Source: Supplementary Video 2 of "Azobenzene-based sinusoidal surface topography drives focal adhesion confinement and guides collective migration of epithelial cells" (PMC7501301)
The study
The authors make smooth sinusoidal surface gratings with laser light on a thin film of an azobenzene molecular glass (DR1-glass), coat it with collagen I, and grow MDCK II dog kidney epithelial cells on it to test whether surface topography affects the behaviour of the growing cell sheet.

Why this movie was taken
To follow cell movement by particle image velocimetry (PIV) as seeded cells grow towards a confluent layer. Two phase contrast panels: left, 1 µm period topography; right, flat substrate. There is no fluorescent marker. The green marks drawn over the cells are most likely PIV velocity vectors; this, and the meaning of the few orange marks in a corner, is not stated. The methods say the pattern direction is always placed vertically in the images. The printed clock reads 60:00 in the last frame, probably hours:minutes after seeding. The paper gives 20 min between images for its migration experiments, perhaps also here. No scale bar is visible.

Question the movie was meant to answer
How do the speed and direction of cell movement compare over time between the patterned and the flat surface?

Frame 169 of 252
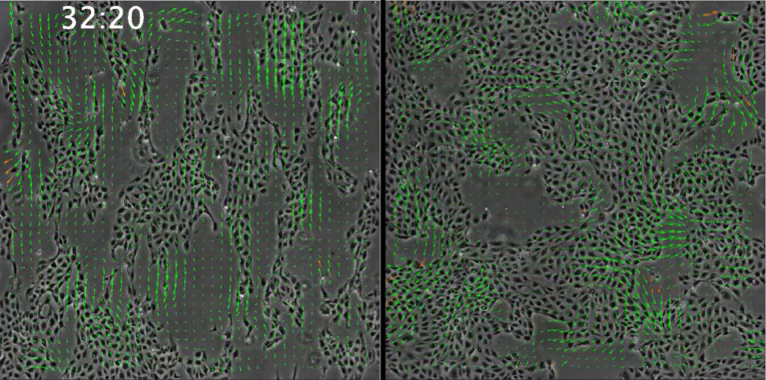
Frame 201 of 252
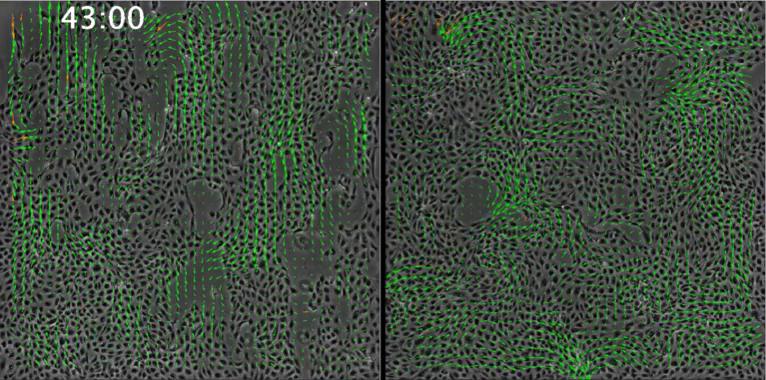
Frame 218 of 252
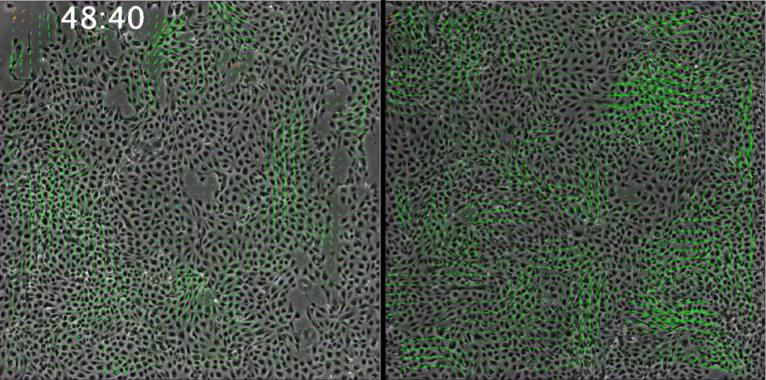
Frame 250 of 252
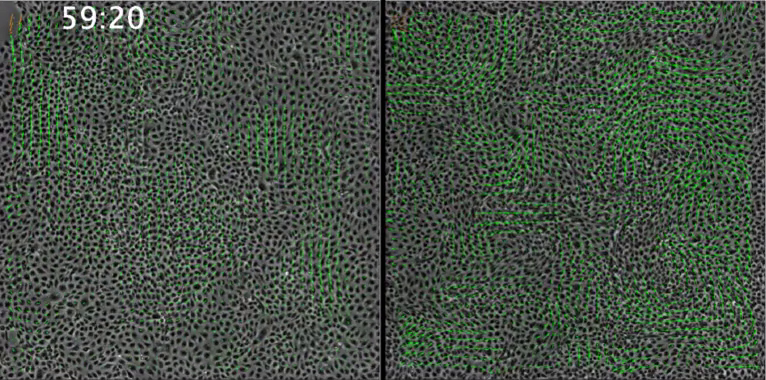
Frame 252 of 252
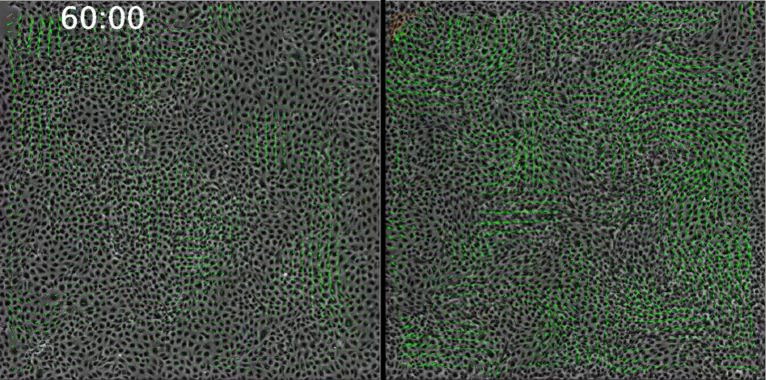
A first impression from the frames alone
The ridge-aligned travel axis outlasts cell elongation in the packed sheet. Packed ridge cells look rounder, yet their longest vectors still lie mostly along the pattern. The bias is looser than in the strand stage (about two-thirds of faster cells within 30° of the ridges, against over four-fifths). Contact guidance is usually inferred from cell shape, and here shape stops reporting the cue while motion still does. Inference: basal adhesions or hidden cryptic lamellipodia may keep sensing 1 µm ridges under a monolayer. Alternatively, junctions may propagate an axis inherited from the earlier strands, as a memory of flow and not ongoing sensing.

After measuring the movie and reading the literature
Packed cells still travel along hidden ridges
In two of three recordings on 1 µm ridges, kidney epithelial cells lost most of their stretched shape as they packed into a sheet yet still moved mainly along the ridges for hours; the source paper already plots both trends, though it does not draw the contrast.

MDCK cells seeded sparsely on 1 µm ridges first form elongated colonies and strands along the ridges, then fill in to a packed sheet of rounder-looking cells. The first reader noticed that the longest velocity marks still point along the ridges in that sheet.

The observation holds in 2 of 3 growing 1 µm fields. In the main ridge panel, texture anisotropy fell from 0.34 at 18-24 h to 0.017 at 54-60 h, while motion order, re-measured with the drawn vectors masked, went only from 0.41 to 0.32, with 71% of fast vectors within 30° of the ridges against 33% by chance; the flat panel stayed near zero. Late shape values there omit nuclei under vectors, so the overlay-free Video 3 field is the better test: texture anisotropy fell from 0.44 to 0.05 by 60-66 h, while motion order was 0.43 [0.39-0.48] at 18-30 h, 0.35 [0.28-0.42] at 54-62 h and 0.26 [0.21-0.30] at 62-70 h; the flat half was slightly negative. Tracking nuclei without PIV agreed in sign. Video 1's 1 µm field did not repeat it: shape stayed anisotropic and motion bias was weak.

The wording is too strong in one respect. Shape does not stop reporting the cue: elongated nuclei still lean along the ridges at 66-70 h, and nuclei lying across the ridges do not move along them. Motion order also fades with packing.

The cause is untested; no movie images adhesions, starts at confluence or removes the ridges. In the Video 3 field, round nuclei (2,504 nucleus-steps) and isotropic patches move along ridges, but not on flat, with bare area at 0.3%. In the main field, tiles bare at 34-38 h are as aligned later as tiles already covered, and late streams do not map onto strand-stage streams, though they do resemble those of 42-50 h (r 0.43). I infer continuing basal guidance as most likely; inherited flow and gap filling remain open. Cryptic lamellipodia are speculation.

The source paper already plots falling coherency (Fig. 2c) and a velocity order parameter peaking at 50-56 h (Fig. 2e), and shows vinculin following the ridges to 96 h (Fig. 3). After 60 h its averages reverse the claim: shape orientation persists while velocity order drops. I did not open the Fig. S4 image. Corneal sheets on silk (PMC3504005) and endothelial streams on grooves (PMC9120158) are close relatives. What is left is a modest per-nucleus split between shape and motion, measured in one field.

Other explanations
1. Memory of flow from earlier strands, carried by junctions (about 20%). For: signed stream velocity at 52-60 h correlates 0.43 with 42-50 h, so streams last hours; cells in newly covered tiles came from aligned strands. Against: no correlation with 22-34 h, and new tiles as aligned as old ones (one field).
2. Filling of vertical gaps (about 15% as the main cause after about 55 h; a larger share at 40-52 h). For: pockets persist to about 52-55 h, and the paper ties its 40-60 h peak to gap closure. Against: bias remains at 0.3% bare area and more than 25 px from gaps, although gaps outside the field cannot be seen.
3. PIV, overlay or stage-drift artefact (about 5%). Against: overlay-free movie, nuclear tracking, median subtraction, flat half of the same frame negative.
4. Apparent loss of shape partly resolution (contributor, not exclusive). Nuclei are about 5 px and the adjacent flat field also falls from AR 1.76 to 1.43. It makes the split look sharper than it is; whole-cell outlines were not segmented.

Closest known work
PMC7501301 (source, opened) is the nearest: it plots falling coherency and peaking S for this experiment. Left over: the explicit contrast and the per-nucleus split.
PMC3504005 (opened by keyword): corneal-limbal epithelial sheets on patterned silk. Topography guides individual migration in the sheet; centrally located cells 'present limited elongation and are less affected by the presence of the topography'; feature-aligned actin occurs inside the sheet too. Same: limited elongation in packed cells over a basal cue. Differs: here packed interior cells still move along the cue.
PMC9120158 (opened by keyword): confluent endothelium on 5 µm grooves moves in antiparallel streams along the grooves, explained through cell alignment. Same: axial motion in a confluent sheet. Differs: those cells stay elongated.
PMC5618285, PMC10372565, PMC5394287: seen only as search results, not opened.

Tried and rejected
Overlay and PIV artefact: rejected with overlay-free Video 3 and nuclear tracking. Drift: raw and median-subtracted S agree. Flat panel as a second replicate: rejected, same recording as Video 3's flat control. Gap filling as the only cause: not supported by the far-from-gap and closed-sheet split. Strand memory: not supported by the occupancy and stream-map tests, not excluded. Complete loss of shape information: rejected. Repeat in Video 1's 1 µm field: came out against. Video 4 as a confluent-start test: weak, wound-confounded, and the Methods do not show that the sheet had no strand history. A first shape script gave no output and was rewritten.

